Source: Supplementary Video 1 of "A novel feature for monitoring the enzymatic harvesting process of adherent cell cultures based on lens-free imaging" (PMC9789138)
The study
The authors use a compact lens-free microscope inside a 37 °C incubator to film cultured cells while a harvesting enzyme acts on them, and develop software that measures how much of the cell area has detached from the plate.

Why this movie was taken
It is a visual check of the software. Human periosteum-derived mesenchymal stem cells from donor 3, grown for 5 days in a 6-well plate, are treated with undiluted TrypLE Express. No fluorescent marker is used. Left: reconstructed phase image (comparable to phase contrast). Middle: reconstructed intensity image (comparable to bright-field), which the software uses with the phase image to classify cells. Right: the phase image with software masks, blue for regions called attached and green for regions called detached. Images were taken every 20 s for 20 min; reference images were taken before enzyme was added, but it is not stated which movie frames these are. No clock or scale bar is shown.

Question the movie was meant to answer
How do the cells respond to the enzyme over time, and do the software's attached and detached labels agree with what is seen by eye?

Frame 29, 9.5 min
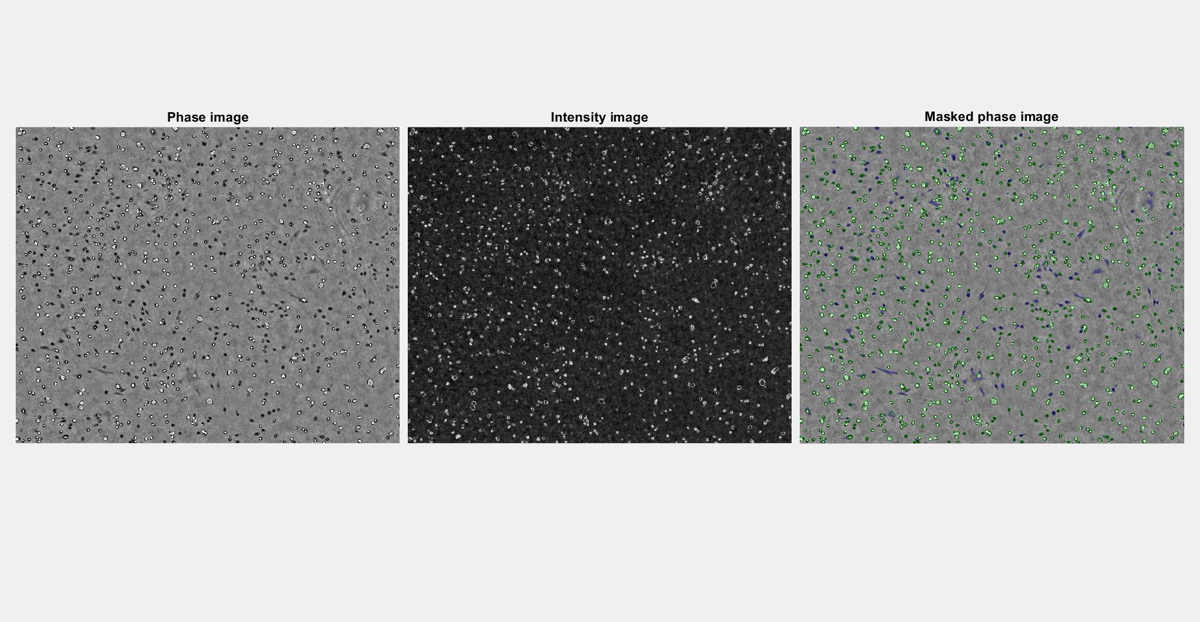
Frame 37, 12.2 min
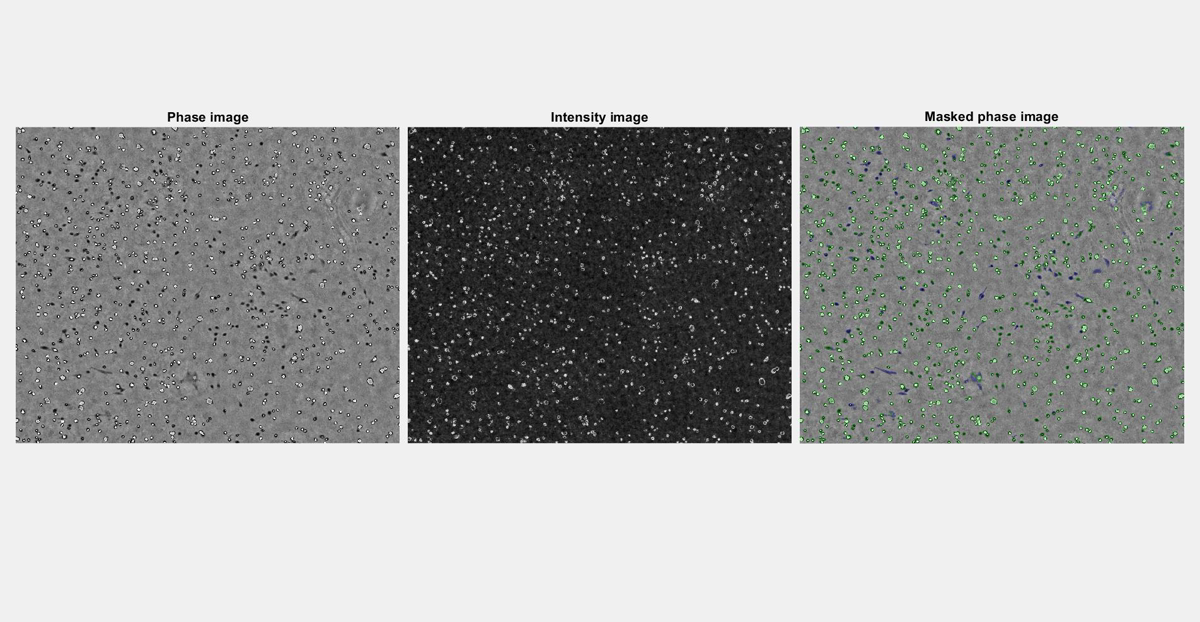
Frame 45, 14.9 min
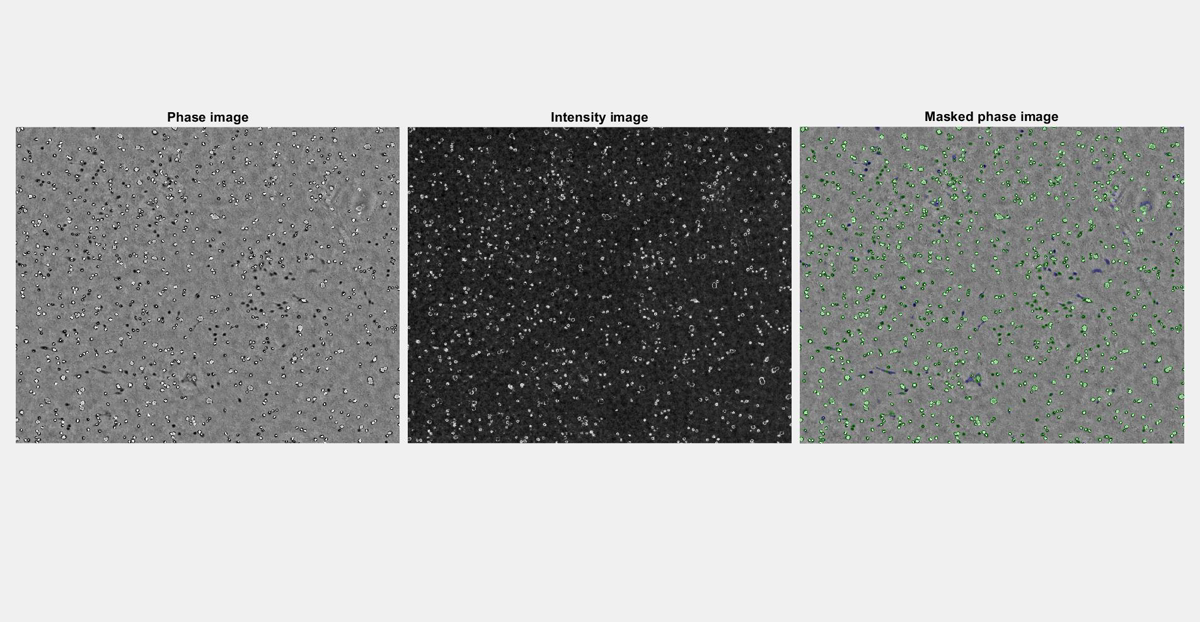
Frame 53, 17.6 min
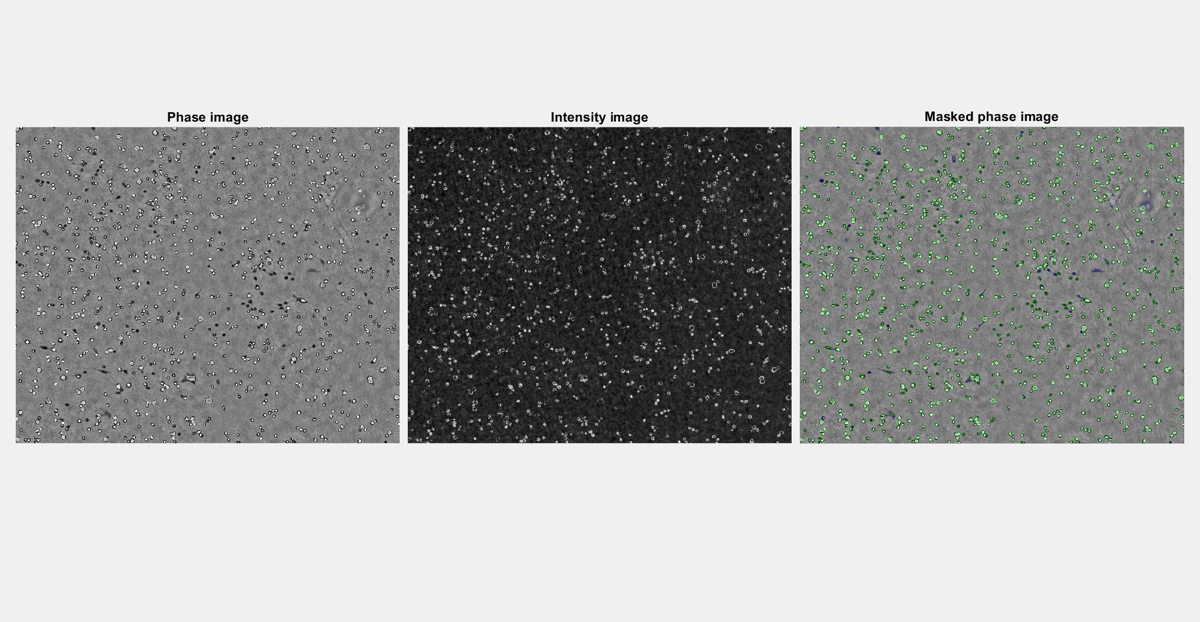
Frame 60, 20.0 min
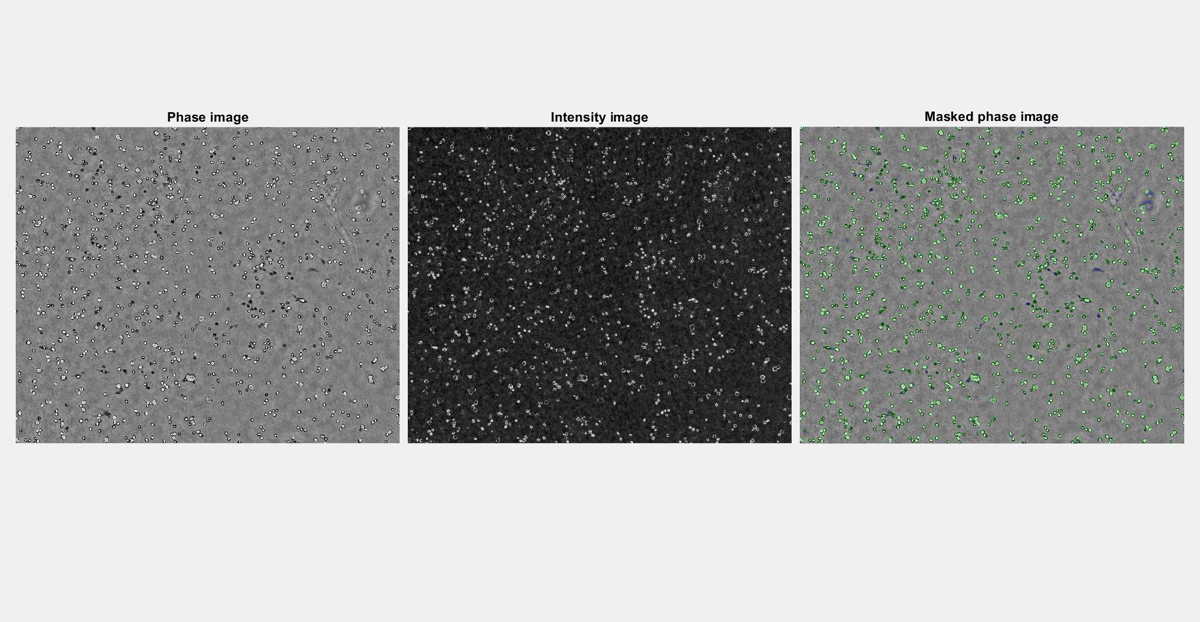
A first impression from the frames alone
A giant thin cell, or joined group, contracts over more than ten minutes while its neighbours took about one. Seen: a faint, star-shaped body spanning about four rounded-cell widths at 9.5 min shrinks to about two and a half at 12.2, two at 14.9, and a compact bright clump by 17.6-20.0 min. Its label goes from none, to attached, to detached. Established: a wider spread area usually carries more adhesions, and very flat, enlarged cells occur in expanded mesenchymal cultures, sometimes as senescent or polyploid cells. Inference: this could be a senescent or multinucleate cell with too many anchors for quick release, or a group held by resistant matrix or cadherins. Such cells could bias a harvest, and thin ones escape the mask until they have already started to retract.

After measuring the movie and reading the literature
A giant thin cell retracts late
One very large, thin stem cell, with a small rounded cell stuck to it, took most of 20 minutes to pull itself in after a harvesting enzyme was added, but two similarly large cells from another donor did so in a minute or two, so size alone does not explain the delay.

What could not be tested comes first. Without a nuclear or membrane stain, one cell cannot be proved, and nothing here measures adhesion, contraction or senescence. This is one body in one movie.

When TrypLE reaches the layer, most cells round within about a minute: the detached fraction is 0.78 by frame 5. It then stalls, reaching 0.90 only at frame 29. A slow minority is therefore normal here, and the paper reports it.

One body low in the field belongs to that minority. It was there from the start, a faint sheet filling a gap between spindle cells, only 13-17 grey levels below background where ordinary cells have a median of 52. The mask misses its centre and labels its tips from about frame 7. Three of four tip positions are near background while ordinary cells are already dark; they darken and move inward. Only 0.4% of background control pixels darken as much. The fourth tip was visible early. Its radius of spread falls from 12.4 px at frame 10 to 8.5 at frame 40, and the labelled hull falls from 544 to 226 px2 between frames 16 and 37, though mask dropouts make the early hull erratic. A small cell that rounded by frame 3 is carried in with it. I favour one giant cell plus a passenger (about 0.7, inferred); two bright rings in the final clump keep two or three thin cells possible.

Does wide spreading explain the delay? Not on its own. In Video 5 (donor 4) 2 of 2 giant sheets collapse quickly; the one measured drops from 13.8 to 9.7 px between frames 4 and 7, about one minute. In Video 4 (donor 2), 1 giant sheet is still spread at 20 min. Thus 2 of 4 giants noticed are slow, across different donors and days. In this movie the largest final objects do turn green later (median frame 31 against 5-9.5), which favours a size effect, but clumps were not separated from large cells.

Published single-cell assays say that contraction speeds trypsin release and strong attachments slow it (PMC6529501), and fibroblasts that spread more on stiff gels released faster (PMC4157833). So strong anchors or weak contraction would both fit, and neither is shown.

By the paper's own heat map this well reached its harvest threshold at 13.3 min; the body turned mostly green at about 15 min. The effect on the harvest measure is small: about 100 px of label. Thin cells do enter the count late. A real but modest case of known heterogeneity.

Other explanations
1. Two or three thin overlapping or fused cells: about 0.17. For: two rings in the final clump; tips as dark as pale ordinary cells. Against: continuous sheet with coordinated inward motion.
2. Several ordinary cells drifting together: about 0.08. For: one passenger does join. Against: ordinary cells are dark by frames 4-6, when 3 of 4 tip positions are not.
3. Matrix or debris folding: about 0.04. For: no marker. Against: it ends bright in phase and intensity like detached cells (Fig 3).
4. Reconstruction or drift artefact: about 0.01. Against: registration is stable.
For the cause, strong anchors, weak contraction, trapped matrix and senescence or polyploidy are all untested and not ranked.

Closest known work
Nearest opened: PMC4157833 (passages): trypsin de-adhesion curves of single 3T3 fibroblasts, time constants of tens of seconds; higher contractility gives faster release. On stiffer gels cells spread more and released faster, which goes against a simple 'wider means slower' rule. Different cells and substrates, no giant cells.
PMC6529501 (passages): HeLa area-time curves in trypsin; traction speeds release and strong focal attachments slow it. Same kind of measurement; drug-treated, no giant cells.
PMC6063016 (passages): stem-cell layers differ in enzyme sensitivity; bulk layers, not single cells.
PMC9789138 (source, opened): slow second phase, no giant cell.
PMC10165398 (abstract only, not opened): rounding on detachment needs actomyosin-dependent cortical remodelling.
Left as new: only that very thin giant cells in stem-cell harvests can be late, and that others are not.

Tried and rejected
Field-wide back-tracking by final size: objects of 8-70 px first turn green at median frames 5-9.5; those above 70 px (n = 33) at median 31. Taken at face value this favours 'large is slow'. I do not rely on it because the largest objects have solidity 0.5-0.8 and many may be clumps that formed late; I did not separate clumps from large cells, so a size trend within this movie is not excluded.
First mask table used a panel offset about 9 px wrong; replaced after template matching. Late hull values rejected. The mask-free radius for Video 5 rises to 9.0 at frame 50 and falls to 4.5 at 60, which is noise from a small object; only frames 3-10 are used. Micrometres not used: the movie has no scale bar and my figure-based estimate was loose (about 3.5-4.7 per pixel).

